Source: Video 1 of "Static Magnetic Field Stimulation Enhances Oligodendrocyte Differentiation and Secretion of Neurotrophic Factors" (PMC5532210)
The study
The authors expose human oligodendrocyte precursor cells (OPCs), derived from induced pluripotent stem cells, to a uniform static magnetic field (0.3 T, 2 hours a day for 14 days) and compare them with unexposed cells for differentiation, neurotrophic factor secretion, myelination and intracellular calcium.

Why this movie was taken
It is one of four representative videos (V1 to V4) of the calcium experiments. Cultured OPCs are loaded with Fluo-4 AM, a calcium dye (green, brighter when calcium rises), and filmed on a confocal microscope. The experiments used field-exposed and control cells, each with or without 10 µM nifedipine, an L-type calcium channel blocker (15 min before imaging). The caption does not say which condition this video shows. By the methods, 15 mM KCl, a depolarising stimulus, is added at 30 s; images are taken every 5 s for 2 min, which fits the 25 frames. Single panel; no clock, label or scale bar is visible in the frames supplied.

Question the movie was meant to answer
Does intracellular calcium in these cells change after KCl is added, and if so in which cells, when and by how much?

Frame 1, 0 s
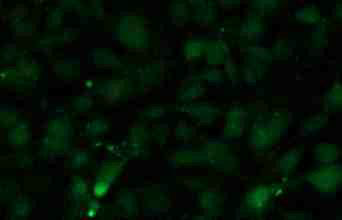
These are human oligodendrocyte precursor cells, progenitors of the brain's myelinating glia, and at this point, 30 s before the scheduled KCl, they are at rest. In OPCs generally, pumps and exchangers hold cytosolic calcium near 100 nM against a roughly ten-thousand-fold gradient, while potassium conductance keeps the membrane negative and voltage-gated calcium channels mostly closed. Raising external potassium by 15 mM should shift the potassium equilibrium potential and depolarise the cells. L-type channels would then open and admit calcium, possibly amplified by release from internal stores. In oligodendrocyte-lineage cells, such entry has been linked to process extension, maturation and myelination, which is why the authors ask whether field exposure alters it and use nifedipine to test the L-type share.

Most cell bodies hold dim, diffuse Fluo-4 signal, consistent with low resting calcium. A few are brighter, notably an elongated cell whose signal is concentrated at one end. That cell may have higher calcium, but Fluo-4 reports at a single wavelength, so greater thickness or dye loading could do the same; only each cell's change from its own baseline will be informative. The small bright specks are probably cell fragments or trapped dye. Nothing here reveals whether these cells were field-exposed or given nifedipine.

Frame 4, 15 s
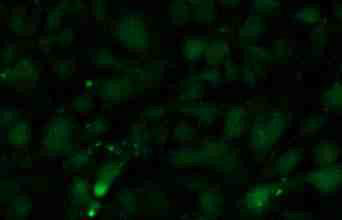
The OPCs stay at rest, with no cell showing a clear calcium rise in these 15 s before the scheduled KCl. Calcium entry and leak are apparently balanced by extrusion and store uptake. Spontaneous transients have been reported in other OPC cultures, but none stands out here at 5 s sampling, although briefer or very local ones could be missed.

Many cell bodies look slightly dimmer than at the start, including the adjacent pair and the large cells. Because the drift is small and shared by many cells, Fluo-4 bleaching or video compression is more likely than a coordinated fall in calcium. The elongated cell keeps its bright end throughout, so that signal is not a passing transient; local thickness, uneven dye or steadily raised calcium all remain possible. This quiet, perhaps slightly declining baseline means that a clear rise after 30 s would stand out against it.

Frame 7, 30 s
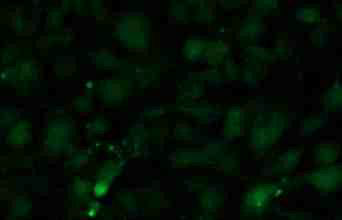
The OPCs are still at rest as the scheduled KCl addition arrives. No cell body rises above its own earlier Fluo-4 level, and the small differences between cells are no larger than the flicker from one image to the next. The elongated cell and the brighter cell beside the specks keep their signal for the full 30 s, so neither is showing a brief transient. Their calcium may be steadily higher, or they may simply be thicker or hold more dye.

The lack of a response in this frame says nothing yet about the channels. Voltage-gated calcium channels open within milliseconds of depolarisation, but added potassium must first mix through the bath and reach the cells, and calcium must then build up against buffering and extrusion. This frame may also precede the addition itself. It therefore serves best as the last baseline point, and the next few images should be the first real test of depolarisation-driven entry.

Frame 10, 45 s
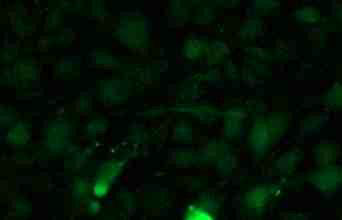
The culture is disturbed between 40 and 45 s, probably as KCl reaches the cells, and the first OPCs begin to brighten within that one interval. An ovoid cell off the far end of the mid-field process gains about a third over its baseline, the elongated cell gains along its shaft and less at its bright end, and a small body touching that end also brightens. Depolarisation opening voltage-gated channels would produce such a start. Most other OPC bodies stay near baseline, so there is no large synchronous entry.

A very bright body appears at the edge of the field, where only a faint glow was present at 40 s. It could be a cell with a steep calcium rise, but loose specks vanish or shift at the same moment, so a dye-rich cell swept in by the added fluid is also possible.

A thin process becomes visible mid-field as its contrast doubles. Calcium entry could explain this, since OPC processes carry voltage-gated calcium channels (PMC5052029). A focus change could too, although unresponsive cell bodies do not become sharper or softer.

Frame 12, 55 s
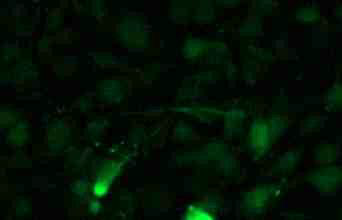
A few OPCs now raise their Fluo-4 signal strongly while most do not. The ovoid cell off the end of the mid-field process has doubled since 40 s. The elongated cell climbs stepwise at 50 and 55 s, until the core of its bright end reaches saturation. The small body touching that end is up by about 70%, and the brighter cell of the adjacent pair by about 15% while its partner does not rise. Several dim bodies around mid-field also brighten at 50 s. Most others keep fading, so illumination has not risen everywhere.

A climb lasting 10 to 15 s after a one-step disturbance fits calcium entry outpacing extrusion, perhaps with store release. The mid-field process gains contrast on the same schedule, so entry there is plausible, though slow refocusing could contribute.

Adding 15 mM potassium probably depolarises cells only to around −50 mV. In mouse OPCs L-type current appears near −30 mV (PMC6916379), while low-voltage-activated channels generate most of the calcium signal in NG2 cells (PMC5052029). Differences in channel type or resting potential could therefore decide which cells respond.

The body at the edge of the field stays in place, near saturation, so further rises there could be hidden.

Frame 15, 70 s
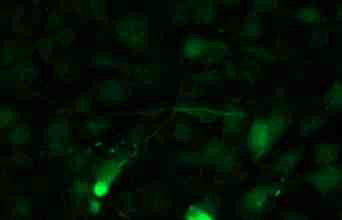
The responding OPCs now diverge: some hold a plateau while others start to recover. The ovoid cell creeps up to slightly more than twice its baseline and holds there, the elongated cell keeps its saturated end, and the brighter cell of the adjacent pair holds its smaller gain. The added potassium presumably stays in the bath, so incompletely inactivated calcium channels could keep admitting calcium at about the rate that pumps and exchangers remove it. A lasting focus change would also give a step and plateau, but it would not explain why other cells reverse.

The dim mid-field bodies that brightened at 50 s lose most of that gain by 70 s, as a brief entry followed by channel inactivation and extrusion would do. The body at the edge of the field also dims from about 65 s and is down by roughly a fifth at 70 s without changing position or width.

Most other bodies fade slightly, probably through bleaching. Some 25 s after the disturbance, slow mixing is a weaker explanation for their silence; few functional channels, too little depolarisation or nifedipine block remain possible.

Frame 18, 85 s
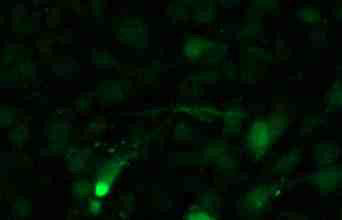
The OPCs show no new calcium response, and the sustained responders keep their signal while the body at the edge of the field clearly recovers. The ovoid cell stays at about twice its baseline and the elongated cell keeps its intense end while its shaft dims a little. The small body touching that end and the brighter cell of the adjacent pair also hold. Continued entry balanced by extrusion could maintain these signals; partial channel inactivation, calcium clearance or bleaching could explain the shaft's slight decline.

The edge body loses nearly half its brightness between 70 and 85 s, yet its width barely changes. A cell that dims in place fits calcium being pumped out or stored after a steep rise better than a cell drifting away. Dye leaking from a damaged cell would look similar.

The mid-field process keeps its contrast and the thin strand running from it toward the elongated cell fades only slightly. Their persistence through the edge body's decline argues against a general loss of focus as its cause. Most other cells remain unresponsive.

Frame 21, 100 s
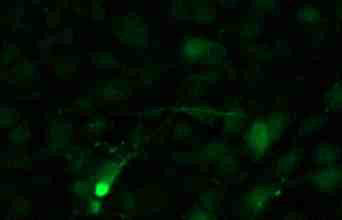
The sustained OPC responders still hold, no new cell joins them, and the body at the edge of the field comes close to its earlier darkness. The ovoid cell remains at nearly twice its baseline, the elongated cell's end stays saturated, and the small body beside that end and the brighter cell of the adjacent pair change little. About a minute after the disturbance, persistent depolarisation with incompletely inactivated channels could sustain these four, and their steadiness while unresponsive cells have faded makes the rise more secure than a dye-rich start alone would.

The edge body falls by half again and is only a faint glow by 95 to 100 s, but to 95 s the glow covers nearly the same width as the bright body did. Falling calcium dims a cell without shrinking it, so recovery from a large transient fits well. Its abrupt start and truncated view still leave dye loss from a damaged cell possible.

The strand between the elongated cell and the mid-field process weakens at 90 s and is traceable again at 95 s while cell bodies barely change, which favours flicker in focus or compression over renewed calcium entry.

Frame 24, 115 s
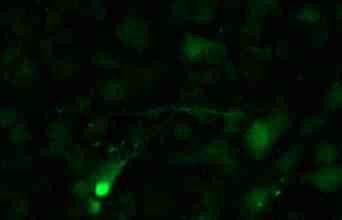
The OPCs stay on a divided course, with no cell starting a rise. The ovoid cell keeps nearly twice its baseline signal, the elongated cell's end stays saturated, and the small body touching it and the brighter cell of the adjacent pair hold. About 70 s after the disturbance, lasting depolarisation could still be balancing calcium entry against extrusion. Saturation hides any change in the elongated cell's core, but not in the ovoid cell, whose plateau can be followed.

The body at the edge of the field is indistinguishable from its surroundings by about 110 s. Its whole course, up in one step and down over about 45 s in place, resembles a calcium transient that the cell cleared, although leakage of dye would also end this way.

The mid-field process loses contrast slowly, which bleaching, clearance of calcium or focus drift could cause.

Overall, the KCl response here is strong in a few cells and absent in most. Unequal depolarisation, channel number or dye loading, or nifedipine block could each contribute, and this movie alone cannot separate them.

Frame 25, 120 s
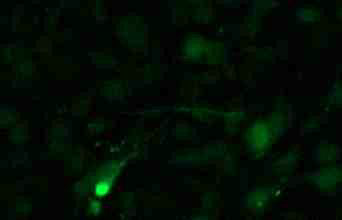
The OPCs end the recording without a visible change in calcium state: over these last 5 s no cell starts a rise and none clearly recovers. The ovoid cell is still at about 1.8 times its baseline and the elongated cell keeps its intense end.

About 75 s after the disturbance, most cells have shown no detectable KCl response. The best responders are the ovoid and elongated cells, which climbed over 10 to 15 s and then held. The small body touching the elongated cell followed them, and one cell of the adjacent pair rose more weakly. Sustained channel entry balanced by extrusion could produce this. The body at the edge of the field and several dim mid-field bodies rose and fell back, as cells that inactivate their channels or clear calcium faster would. A focus shift at 45 s may add to individual changes but does not easily give such different time courses.

The silent majority may lack enough functional channels, depolarise too little or be blocked by nifedipine. With no later stimulus such as an ionophore, the movie also cannot show that their Fluo-4 could have reported a rise.

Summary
Human OPCs keep cytosolic calcium low by balancing leak and entry against extrusion and store uptake. Added potassium should depolarise them and open voltage-gated calcium channels, including L-type. From 0 to 40 s no cell shows a clear Fluo-4 rise, and most dim by about a tenth, probably through bleaching.

Between 40 and 45 s the culture is disturbed, probably by KCl arriving: loose specks vanish or shift, and the background steps up slightly. Within that interval several cells start to brighten. An ovoid cell off the end of the mid-field process doubles by 55 s. The elongated cell brightens along its length until its end saturates, a small body touching that end nearly doubles, and one cell of an adjacent pair gains about a quarter. These hold with little decline to 120 s, as continued entry balanced by extrusion would allow. A very bright body at the edge of the field appears at 45 s, dims in place from about 65 s and is gone by about 110 s; a few dim mid-field bodies rise at 45 to 50 s and lose most of the gain by about 75 s. Most other cells only fade, by roughly 30% overall.

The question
The movie shows a selective response. Fluo-4 signal rises in a minority of cells, starting at 45 s, about 15 s after the scheduled addition, and peaking 10 to 30 s later. The ovoid cell reaches about 2.2 times its baseline; the elongated cell's end reaches at least 1.6 times, with saturation hiding the rest. The edge body may be a large transient responder, but dye loss from a damaged or swept-in cell is not excluded. These are ratios of displayed brightness, so no calcium concentration follows. A focus change at 45 s may contribute, particularly to the thin processes, but unresponsive cells do not change sharpness, and rises that are gradual, unequal and partly reversible fit calcium better. The paper's other videos show a similar step in background at the eighth or ninth image; one then has strong rises in many cells, while two show few or none. Disturbance alone therefore does not make cells brighten. The condition is unstated, so the response cannot be assigned to nifedipine, field exposure or their absence.

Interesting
First, responders follow two courses: the ovoid and elongated cells hold a plateau, while the edge body and some dim bodies return toward baseline. They could differ in channel inactivation, in the mix of L-type and low-voltage-activated channels, or in extrusion. The latter channels carry most of the signal in mouse NG2 cells (PMC5052029), whereas L-type current in mouse OPCs appears only near −30 mV (PMC6916379). Confidence is moderate for the two courses and low for the cause. Adding nifedipine or a T-type blocker during the plateau, then staining for PDGFRα, O4 and a neuronal marker, would test it.

Second, the elongated cell's signal is concentrated at one end throughout. Local calcium entry or a store-rich region is possible, but so is thickness or dye. Confidence is low. A ratiometric dye with z-stacks would separate these.

Third, the elongated cell's extension runs toward the mid-field process, whose far end lies near the ovoid cell, and the process brightens on the same schedule as both cells. They may be in contact and share signals, or the process may belong to a neuron-like cell, though simultaneous KCl arrival and focus are simpler. Confidence is low. Membrane labelling, then stimulating one cell while imaging the other, would test it.

